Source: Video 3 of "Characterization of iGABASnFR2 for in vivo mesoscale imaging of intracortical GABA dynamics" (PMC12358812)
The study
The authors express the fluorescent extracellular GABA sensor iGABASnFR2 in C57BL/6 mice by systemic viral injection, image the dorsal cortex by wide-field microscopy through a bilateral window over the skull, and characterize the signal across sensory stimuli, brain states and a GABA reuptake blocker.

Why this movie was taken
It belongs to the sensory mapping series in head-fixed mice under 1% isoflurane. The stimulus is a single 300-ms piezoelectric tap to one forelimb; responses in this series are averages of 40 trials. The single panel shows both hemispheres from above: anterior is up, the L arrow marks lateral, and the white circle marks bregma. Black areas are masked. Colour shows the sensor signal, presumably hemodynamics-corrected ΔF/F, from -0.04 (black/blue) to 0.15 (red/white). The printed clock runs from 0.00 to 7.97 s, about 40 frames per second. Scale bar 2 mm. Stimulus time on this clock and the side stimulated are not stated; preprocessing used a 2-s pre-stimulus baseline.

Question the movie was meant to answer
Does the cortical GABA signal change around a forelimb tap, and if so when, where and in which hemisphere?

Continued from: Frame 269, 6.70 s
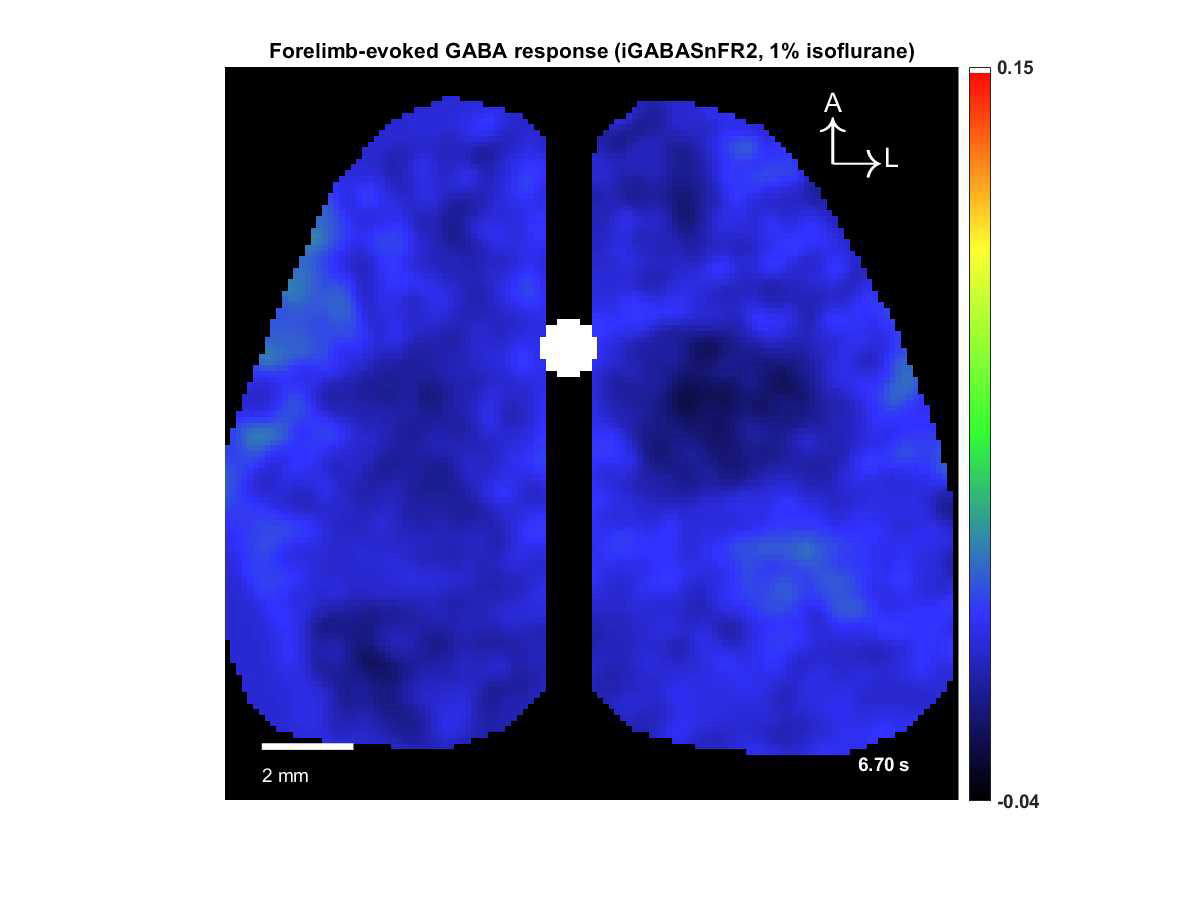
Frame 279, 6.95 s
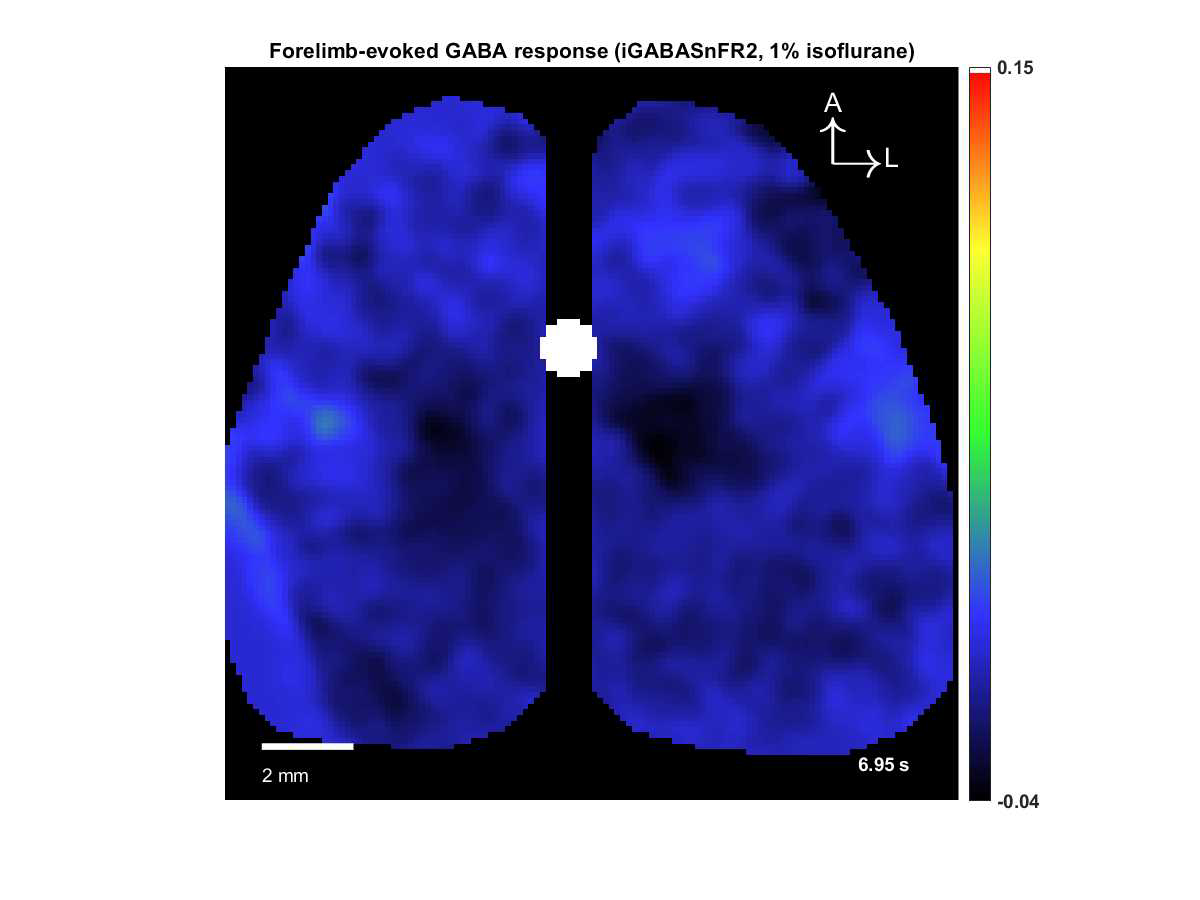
Interneurons in paired central territories behind bregma probably fall further silent while uptake keeps clearing GABA, so the lull deepens again. The right trough reaches the -0.04 floor by 6.83 s and contracts toward the midline, into probable hindlimb/trunk somatosensory and adjoining parietal cortex. A weaker left counterpart deepens alongside it, with a small core near the floor by 6.90 s. By 6.95 s the left one has begun to soften, whereas the right core stays near the floor. The shrinkage at 6.70 s was therefore not the lasting recovery it might have suggested.

Other networks follow different courses: right parietal GABA loses its weak high by 6.83 s, posteromedial cortex begins to sink on both sides after 6.90 s, and right medial frontal cortex, probably motor, rises briefly to about 0.015 at 6.90 s and then ebbs. Small lateral highs on both sides at 6.95 s remain within the pre-tap range.

The matched troughs suggest a coordinated isoflurane down-state. They also overlap the territories active at 5.03-5.38 s, so delayed blood absorption could contribute to the persistent cores. Nearly 4 s after the label, neither explanation requires continuing tap-driven inhibition.

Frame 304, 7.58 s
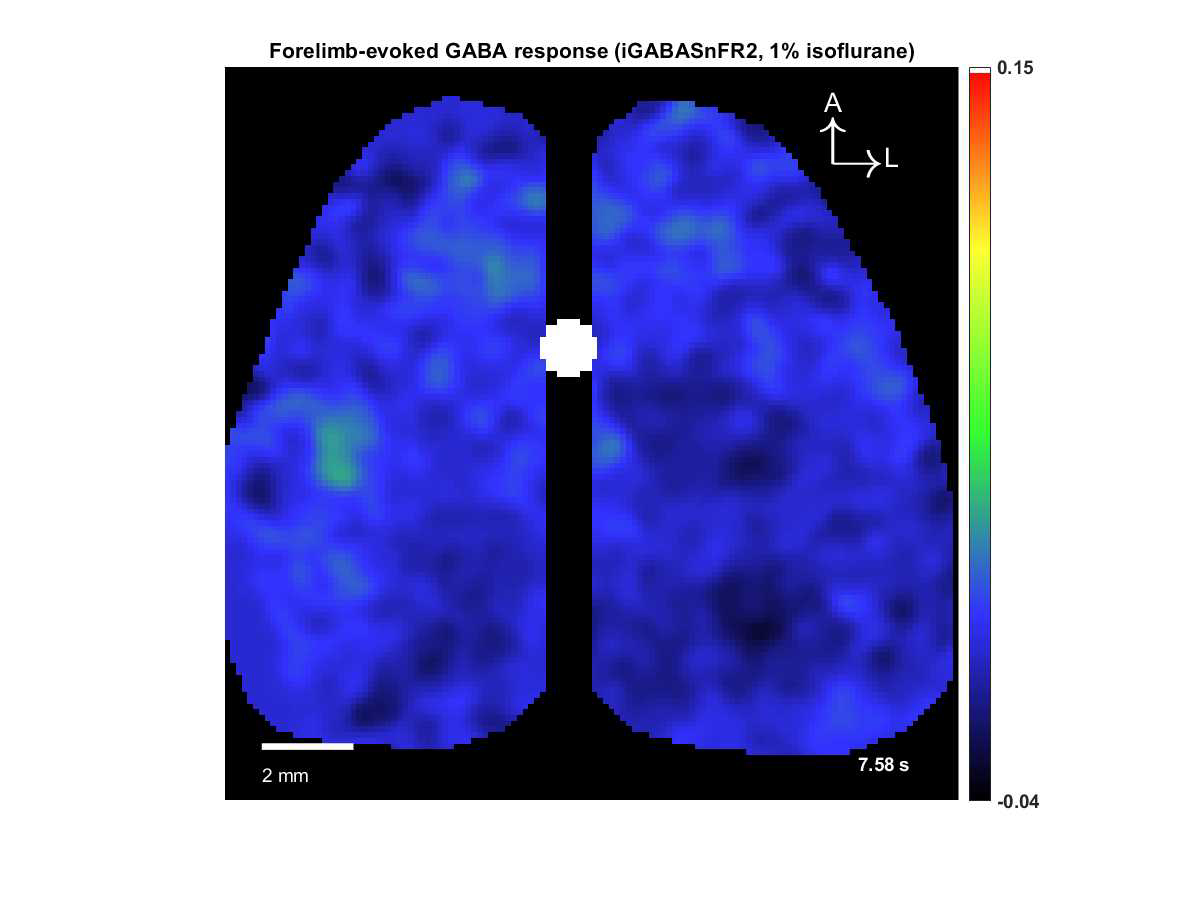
Local circuits probably pass in and out of short lulls, so interneurons in different areas pause and resume GABA release at different times. The troughs behind bregma lift by 7.05 s, while probable retrosplenial and medial visual cortex falls toward -0.03 to -0.04 on both sides. Frontal and lateral cortex is back near zero by 7.15 s, whereas posterior areas recover only to about -0.02 before dimming again by 7.25 s, and right central and posterior lows re-form by 7.47 s. The right core's lift and return within about half a second makes delayed blood absorption a less likely cause of these cores.

By 7.58 s GABA has recovered across most of the left hemisphere and both medial frontal, probably motor, areas (about 0.02-0.03), while right central and posterior cortex lags. A left lateral patch, probably barrel or secondary somatosensory cortex, waxes and wanes in place and reaches about 0.03-0.04. About 4.6 s after the label and smaller than the 1.00 s rise, it is probably spontaneous, though a fixed local correction residual is possible.

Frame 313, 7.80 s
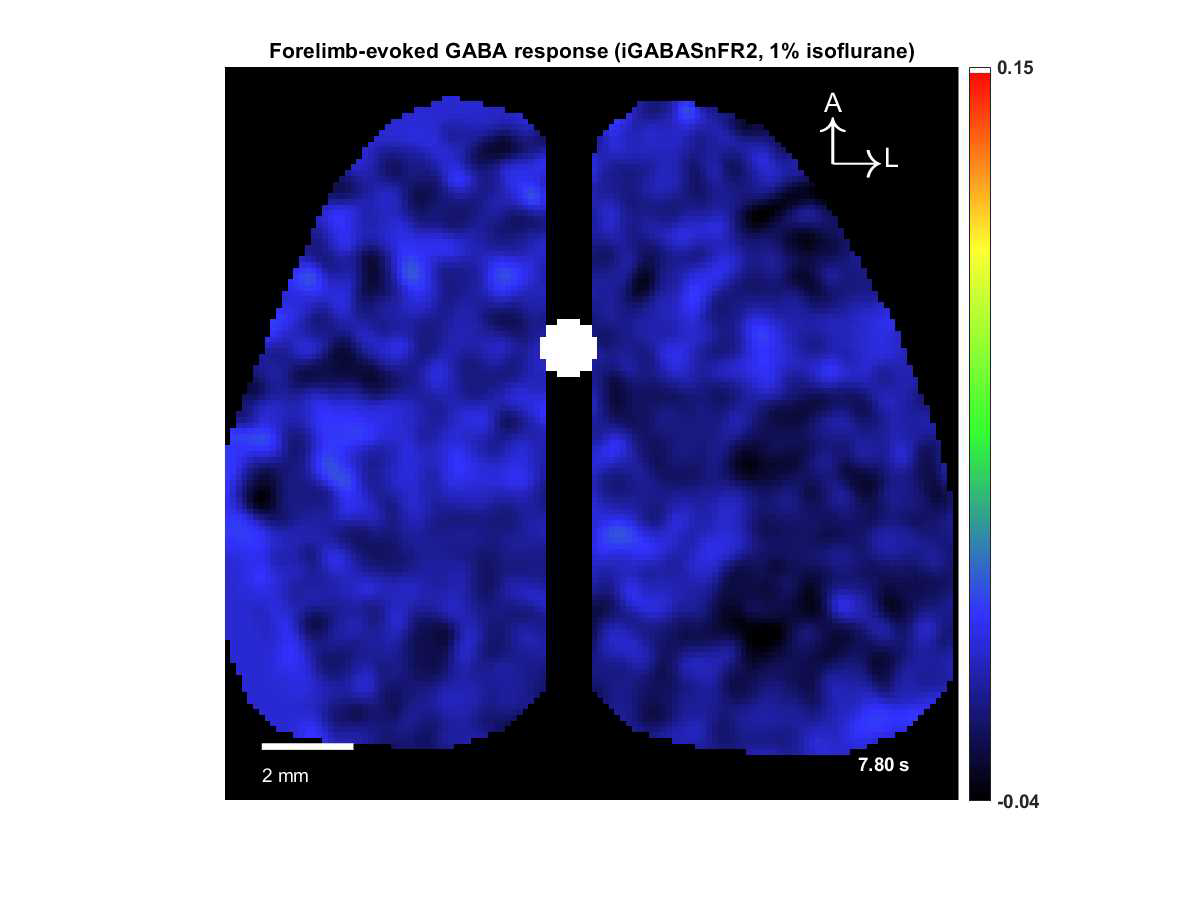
Interneurons in both hemispheres probably release less GABA again as the brief up-state ends, with the right hemisphere entering the deeper lull. Right frontal and left lateral highs fade mainly between 7.60 and 7.65 s, while a small left medial frontal patch, probably motor cortex, holds about 0.03 before ebbing by 7.75 s.

On the right, low signal forms along a lateral strip from the parietal core through probable forelimb somatosensory cortex into frontolateral cortex, reaching about -0.03 to -0.04 by 7.70-7.72 s. Cortex at bregma level returns near zero by 7.80 s, but parietal and posterior cores stay low.

The quick changes could be local isoflurane down-states. However, fine mottling is growing over both hemispheres as the record nears its end, much as in its first tenth of a second, so filtering may exaggerate these small patches, and the dark spots fixed at the left lateral edge and in right posterior cortex could be vessel or correction residuals. Nearly 4.8 s after the label, no forelimb response reappears.

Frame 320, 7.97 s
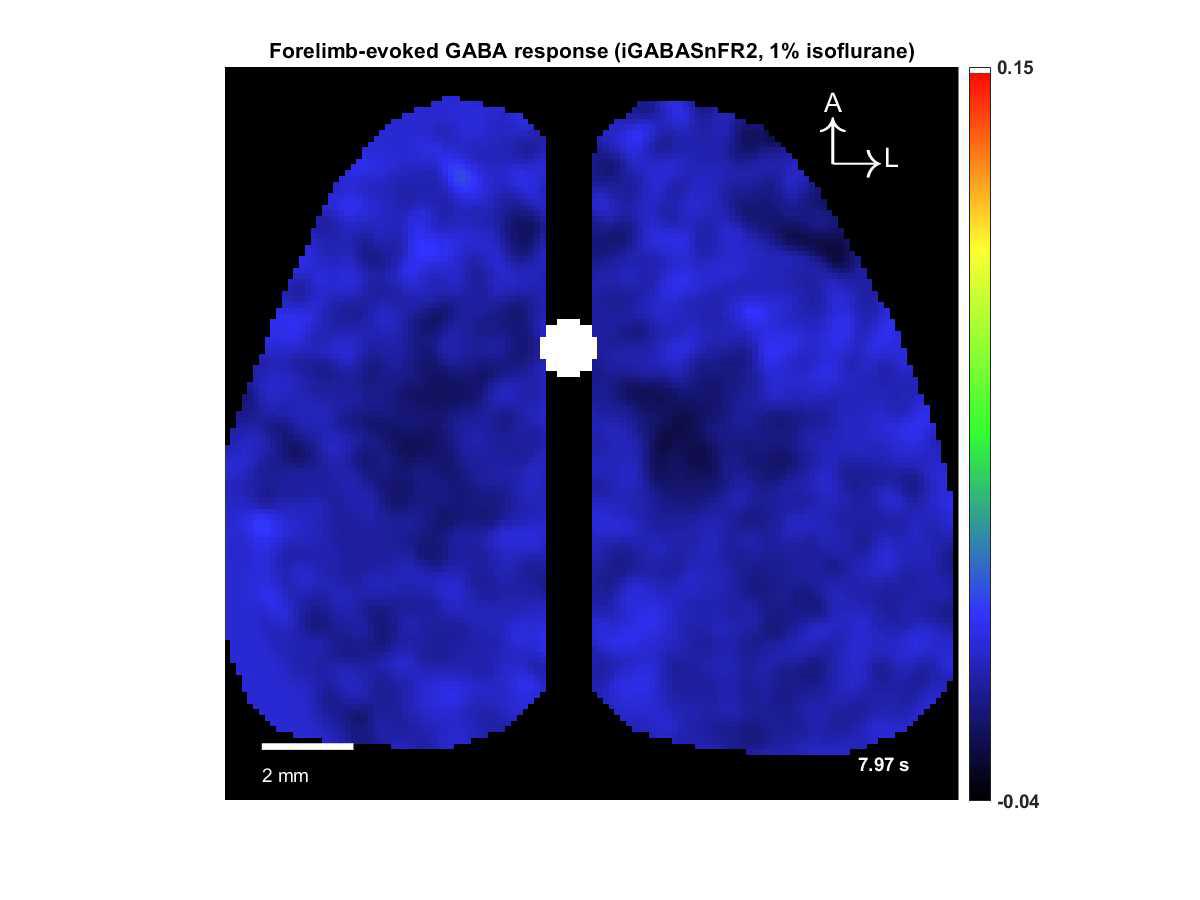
Interneurons in right central and parietal cortex probably release still less GABA at first, extending the lull: a band behind bregma and a posterior core reach the -0.04 floor by 7.90 s, while left central cortex dims more patchily. Then, mainly between 7.92 and 7.97 s, both hemispheres return to nearly uniform signal around zero, leaving only weak paired lows behind bregma, the right near -0.03.

Renewed release could lift the troughs, but it would not also erase small highs and the fixed dark spot at the left lateral edge. Their joint loss at the end of the recording suggests a filter-edge effect; the first frame is similarly flat, and mottling appears within 0.1 s of it.

Over the whole movie, only the rise at about 3.02-3.45 s is focal, tied to the tap and clearly larger than spontaneous fluctuation: strongest in right probable forelimb cortex, weaker on the left, then followed by undershoot. The smaller parietal and cortex-wide rise at about 4.8-5.9 s exceeds pre-tap levels in parietal cortex and may be a late rebound. Nothing here suggests that tap-driven GABA release persists five seconds later.

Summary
Cortical interneurons release GABA onto pyramidal cells and one another, and GAT-1 and GAT-3 clear it. iGABASnFR2 reports the resulting extracellular balance, pooled over many cells.

Before the tap, GABA fluctuated under isoflurane: early dips, a bilateral rise to about 0.05-0.06 at 1.00 s, and staggered lows and recoveries through 2.85 s, probably up- and down-states. A stimulus label appeared at 2.98 s, when lateral cortex was already slightly raised. From 3.02 s GABA rose sharply in right probable forelimb somatosensory cortex, presumably as thalamic volleys recruited interneurons. It peaked near 0.11-0.12 at about 3.15 s, with a later, weaker left territory near 0.07. The rise cleared by 3.45 s.

Signal then fell below baseline in central cortex of both hemispheres. At 3.83 s the left core sat at the scale floor while the right trough had begun lifting; both recovered by 4.10-4.20 s. A posterior wave peaked near 0.04 at about 3.90 s. Paired parietal rises followed from 4.8 s, up to about 0.05 at 5.38 s, then a broad rise at 5.70 s, a weaker one at 6.2-6.3 s and a right central trough at 6.60 s. By 7.97 s most cortex was near zero, though a filter-edge effect probably contributes.

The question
Yes, cortical GABA changes around the tap. The evoked focus emerges at 3.02-3.05 s, about 0.05-0.08 s after the label, reaches half its height near 3.06 s, peaks at about 3.15 s and is gone by 3.45 s. It is strongest in right probable forelimb cortex, so the left forelimb was probably tapped. The left response begins about 40 ms later and lies behind the mirror image of the right focus. The right peak is about twice the largest pre-tap rise. Undershoot is visible from about 3.5 to 4.1 s, but may include blood absorption. Lateral cortex brightened from 2.88 s, but farther lateral than the evoked focus, so that rise is probably separate. Exact latency remains uncertain because changes faster than about 5 Hz are nearly absent and sensor binding adds delay. The stimulated side, trial variability and statistics are not shown.

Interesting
1. The left response is not homotopic: it sits nearer hindlimb than forelimb territory. Ipsilateral forepaw responses in rats are likewise smaller, later and partly displaced posteriorly (PMC3400596). Vibration of other body parts could also contribute. Confidence is high in the displacement, low in the cause. Anaesthetizing the tapped limb or silencing the callosum would separate these.

2. The post-tap trough is as broad on the left as on the right, and its left core lasts longer, despite the weaker left rise. Whisker and hindlimb recordings of the series show similar paired central troughs. This could be a stimulus-triggered bilateral down-state rather than local exhaustion of release. Confidence is moderate in the mismatch, low in the cause, since haemoglobin could contribute. A GABA-insensitive sensor control, reflectance imaging and local electrical recordings would separate these.

3. A broad bilateral rise about 2-3 s after the tap exceeds pre-tap levels in parietal cortex, and a similar rise occurs at about 5-6 s in the whisker and hindlimb recordings. It could be a delayed rebound up-state, or a repeated blood-correction residual. Confidence is moderate that it is linked to the stimulus, low in the cause. Sham trials, single-trial alignment and different isoflurane depths would test it.

4. Rises and lulls often pair across hemispheres, before and long after the tap, suggesting callosal or shared thalamic control of inhibition. Confidence is moderate in the pairing, low in the route, because shared noise correction could mimic it. Callosal silencing with simultaneous excitatory-activity imaging would help.

